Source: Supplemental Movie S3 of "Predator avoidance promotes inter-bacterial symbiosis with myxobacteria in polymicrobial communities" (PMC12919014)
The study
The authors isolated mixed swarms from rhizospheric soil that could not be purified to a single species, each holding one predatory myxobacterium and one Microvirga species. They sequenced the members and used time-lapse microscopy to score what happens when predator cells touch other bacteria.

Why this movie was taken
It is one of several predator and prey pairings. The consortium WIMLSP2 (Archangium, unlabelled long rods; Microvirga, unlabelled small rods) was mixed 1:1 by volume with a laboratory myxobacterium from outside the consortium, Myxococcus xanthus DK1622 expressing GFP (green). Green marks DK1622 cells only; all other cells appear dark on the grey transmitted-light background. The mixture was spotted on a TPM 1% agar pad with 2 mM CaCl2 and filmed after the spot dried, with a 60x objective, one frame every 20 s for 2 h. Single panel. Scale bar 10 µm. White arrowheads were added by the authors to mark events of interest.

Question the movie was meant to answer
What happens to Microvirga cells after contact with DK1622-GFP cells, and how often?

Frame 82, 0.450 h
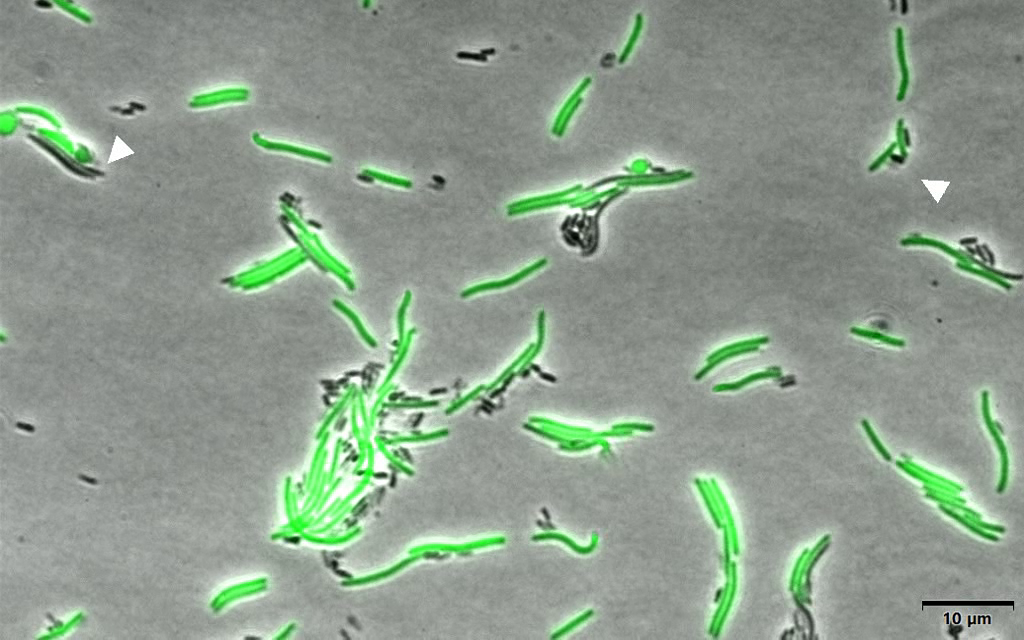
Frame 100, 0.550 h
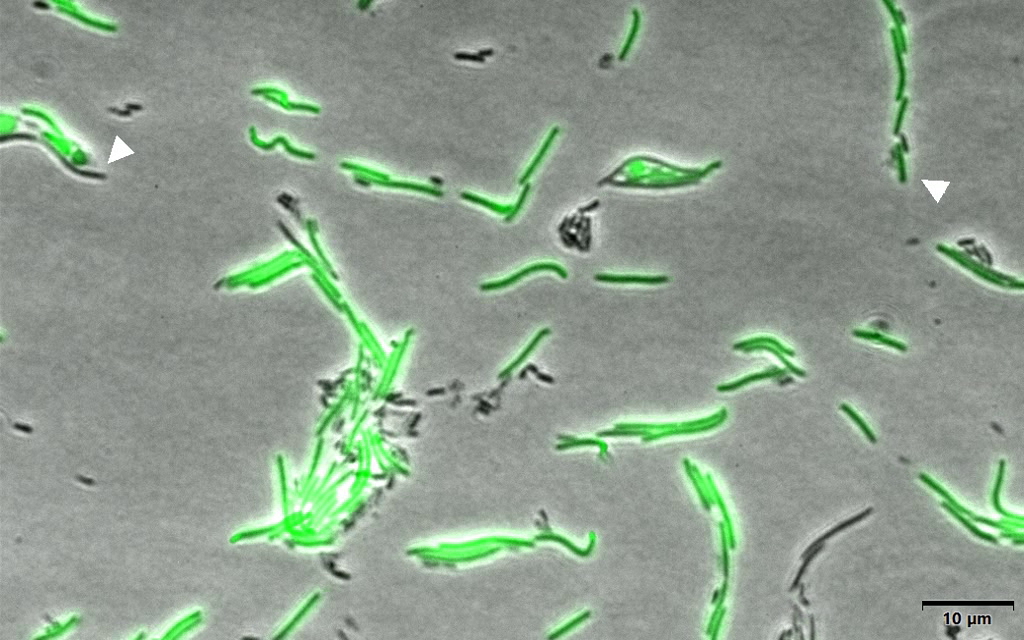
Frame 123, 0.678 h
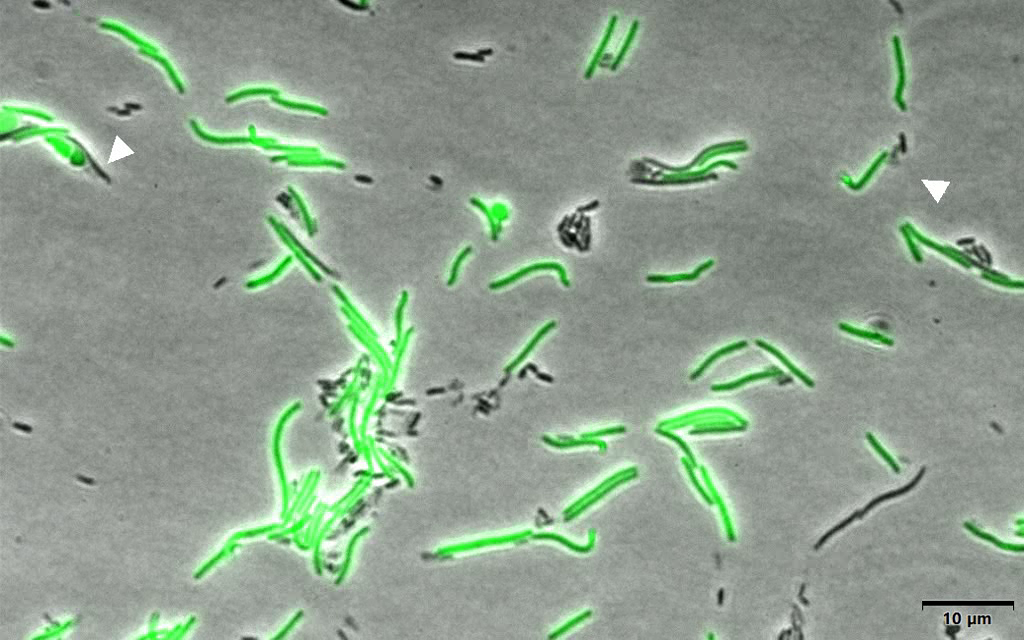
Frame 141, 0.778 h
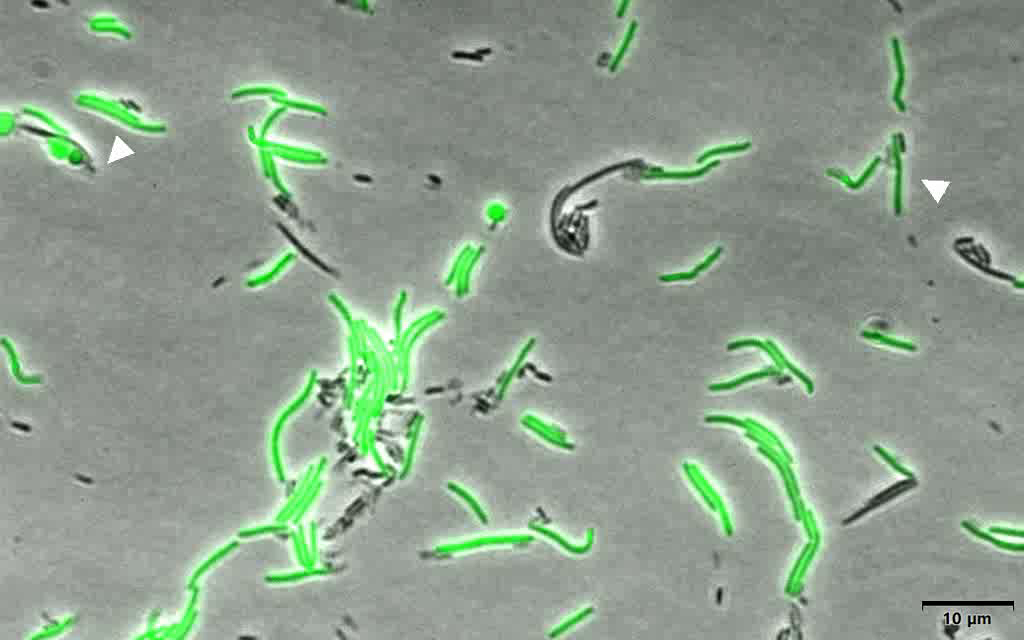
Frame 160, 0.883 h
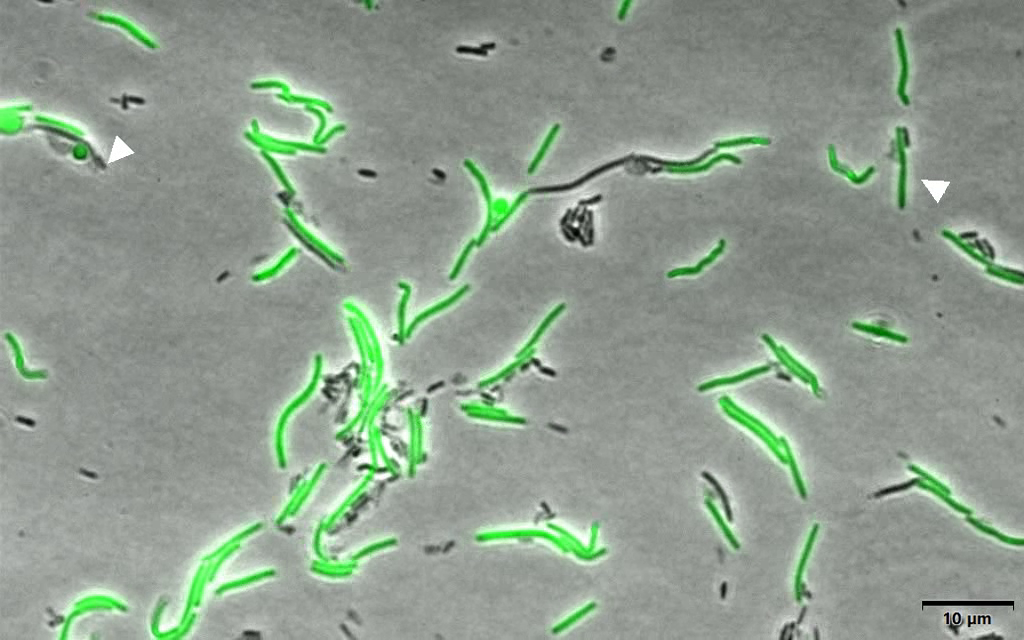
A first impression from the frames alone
Archangium may injure the foreign predator: DK1622 swells and sometimes bursts where long unlabelled rods lie or have recently lain. Seen: rod-shaped DK1622 cells become GFP-filled spheres. Three lose their GFP in place (about 0.67, 0.80 and 1.53-1.59 h), each with a long unlabelled rod close by. The raft above the old group had an unlabelled long rod lying almost still in it from about 0.5 h, and a sphere formed there near 1.17 h. No long unlabelled rod is seen to swell. The movie was made to follow Microvirga, so damage to the labelled predator is outside its question. Inference: contact-dependent or short-range antagonism by Archangium, possibly delayed by minutes. Against it: many touched DK1622 leave as rods, some bulges arose with no Archangium touching, and sibling killing or envelope stress gives the same shapes.

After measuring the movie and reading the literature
Foreign predator cells balloon and burst near Archangium
In one movie, ten green Myxococcus xanthus cells swelled and three of them lost their contents, and at seven of the ten places a long cell, presumably the soil predator Archangium, had been alongside within the previous 20 minutes, but whether it caused the damage is untested.

Cause first: no movie here pairs DK1622 with Archangium alone, or DK1622 alone, so whether Archangium does the damage is untested.

What is seen is firm. In a movie made to count Microvirga killed by Myxococcus xanthus, ten M. xanthus cells swell, mostly into spheres about 1.4-2.4 um wide. Three of the ten lose their green contents in place: one falls from 182 to 8 grey levels in a single 20 s step, another from 174 to 8 in two, and the third turns diffuse over a few minutes before leaving a ghost. Neighbours stay bright, so this is not bleaching or focus.

By eye a long unlabelled rod had been at the cell or its raft before swelling in nine of ten; the tenth, already round when inspected, cannot be ordered. One cell that looked untouched had a rod tip against its raft 2-6 min earlier. The automated check found a rod at 7 of 10 sites in the preceding 20 min against 22% of ordinary green sites, and 6 of 10 against 16-17% at 10 min. At 5 min, 3 of 10 was not significant, and three sites had no automated contact at any window. The method was revised after a first attempt, and the ten events sit in only four or five places, so P values near 0.001 overstate the case.

The only DK1622 movie without the consortium, S4, has about twice the green area and one new sphere against ten. It opens with two spheres and grey ghost-like vesicles, so DK1622 can swell without Archangium. S4 also lacks Microvirga and consortium medium. Touched DK1622 cells that stay rods were seen but not counted. A delayed or soluble effect, or swelling in crowded rafts that Archangium also visits, remains possible. I hold contact or short-range antagonism by Archangium at about 50%.

The source paper scores only prey lysis. Its text as read, Figure 6, the movie legends and the supplement passages report no damage to DK1622. The nearest paper opened shows SitA toxins, exchanged through the outer membrane, rounding up or elongating M. xanthus targets, with massive lysis against environmental isolates. What is left as new is a possible aggressor of another genus and live ballooning within minutes.

The decisive test is spheres per DK1622 cell-hour, scored blind, in DK1622 alone, with Microvirga, with consortium filtrate, and with an axenic Archangium; the paper describes monocultures nearly identical to consortium members.

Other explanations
1. Spontaneous swelling, sibling killing or envelope stress of DK1622 on this nutrient-free pad, with Archangium merely sharing the same rafts and prey clusters (about 23%). For: 1 new and 2 old spheres in S4 with no Archangium; raft and trapped cells are over-represented. Against: 1 against 10 new spheres despite more DK1622 in S4; stationary green sites have 22%, not 70%, recent contact.
2. Diffusible product or carried-over medium from the consortium (1:1 vol/vol mix), from Archangium or Microvirga (about 17%). For: S4 lacks both organisms and the medium; the automated link is weak at 5 min and appears only at 10-20 min. Against: spheres sit at 4-5 places rather than across the field (impression, not a spatial test).
3. Microvirga contact or feeding damage (about 7%). For: G1, G2 and H form beside Microvirga. Against: E and I have no Microvirga cluster against them.
4. Myxospore formation or phototoxicity (about 3%). Against: bursting and grey ghosts do not fit spores; S4 was imaged with the same 20 s protocol.

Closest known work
Nearest, opened by keyword: PMC5562445, SitA toxins passed between myxobacteria by outer membrane exchange; SitA3-poisoned M. xanthus target cells round up, SitA1/2 cells become filaments, and massive lysis is noted when DK1622 derivatives are mixed with environmental isolates. Same: one myxobacterium poisons another and targets become round. Differs, and so left as new: a member of another genus (Archangium) as the possible aggressor, and ballooning and loss of contents followed live within minutes; both as association only.
PMC10433427 (opened by keyword): review; whether M. xanthus Rhs proteins act in interspecies competition is open.
Abstract openings only: PMC5801462 (type VI secretion sibling conflict); PMC6880969 (killing between natural M. xanthus strains); PMC8460266 (contact killing of prey with plasmolysis); PMC7643160 (a Sorangium compound induces M. xanthus sporulation).
No paper found shows Archangium killing M. xanthus (5 searches, mostly abstracts, so not exhaustive).

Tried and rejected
First long-rod segmentation: overlay missed rods inside phase halos; remade as a ridge filter on the red (phase) plane with low green. The new one still misses some rods and takes some Microvirga chains for long rods.
Bleaching, focus or splice as cause of GFP loss: rejected, neighbours keep GFP and a ghost remains.
Automated sphere tracks include many raft-end calls and miss C and F. Main-movie spheres counted were checked by eye; several early tracks inside the large green group (f11-131) were not inspected at full size and are not counted. In S4, tracks at (550,607) and (578,650) were rods curling or crossing; the other short S4 tracks were checked only in an 18-frame sweep that showed no further new sphere, so a brief one could be missed.
The first reader's bulges without Archangium touching: E, the clearest, had contact at f86-92, though the automated test did not register it.

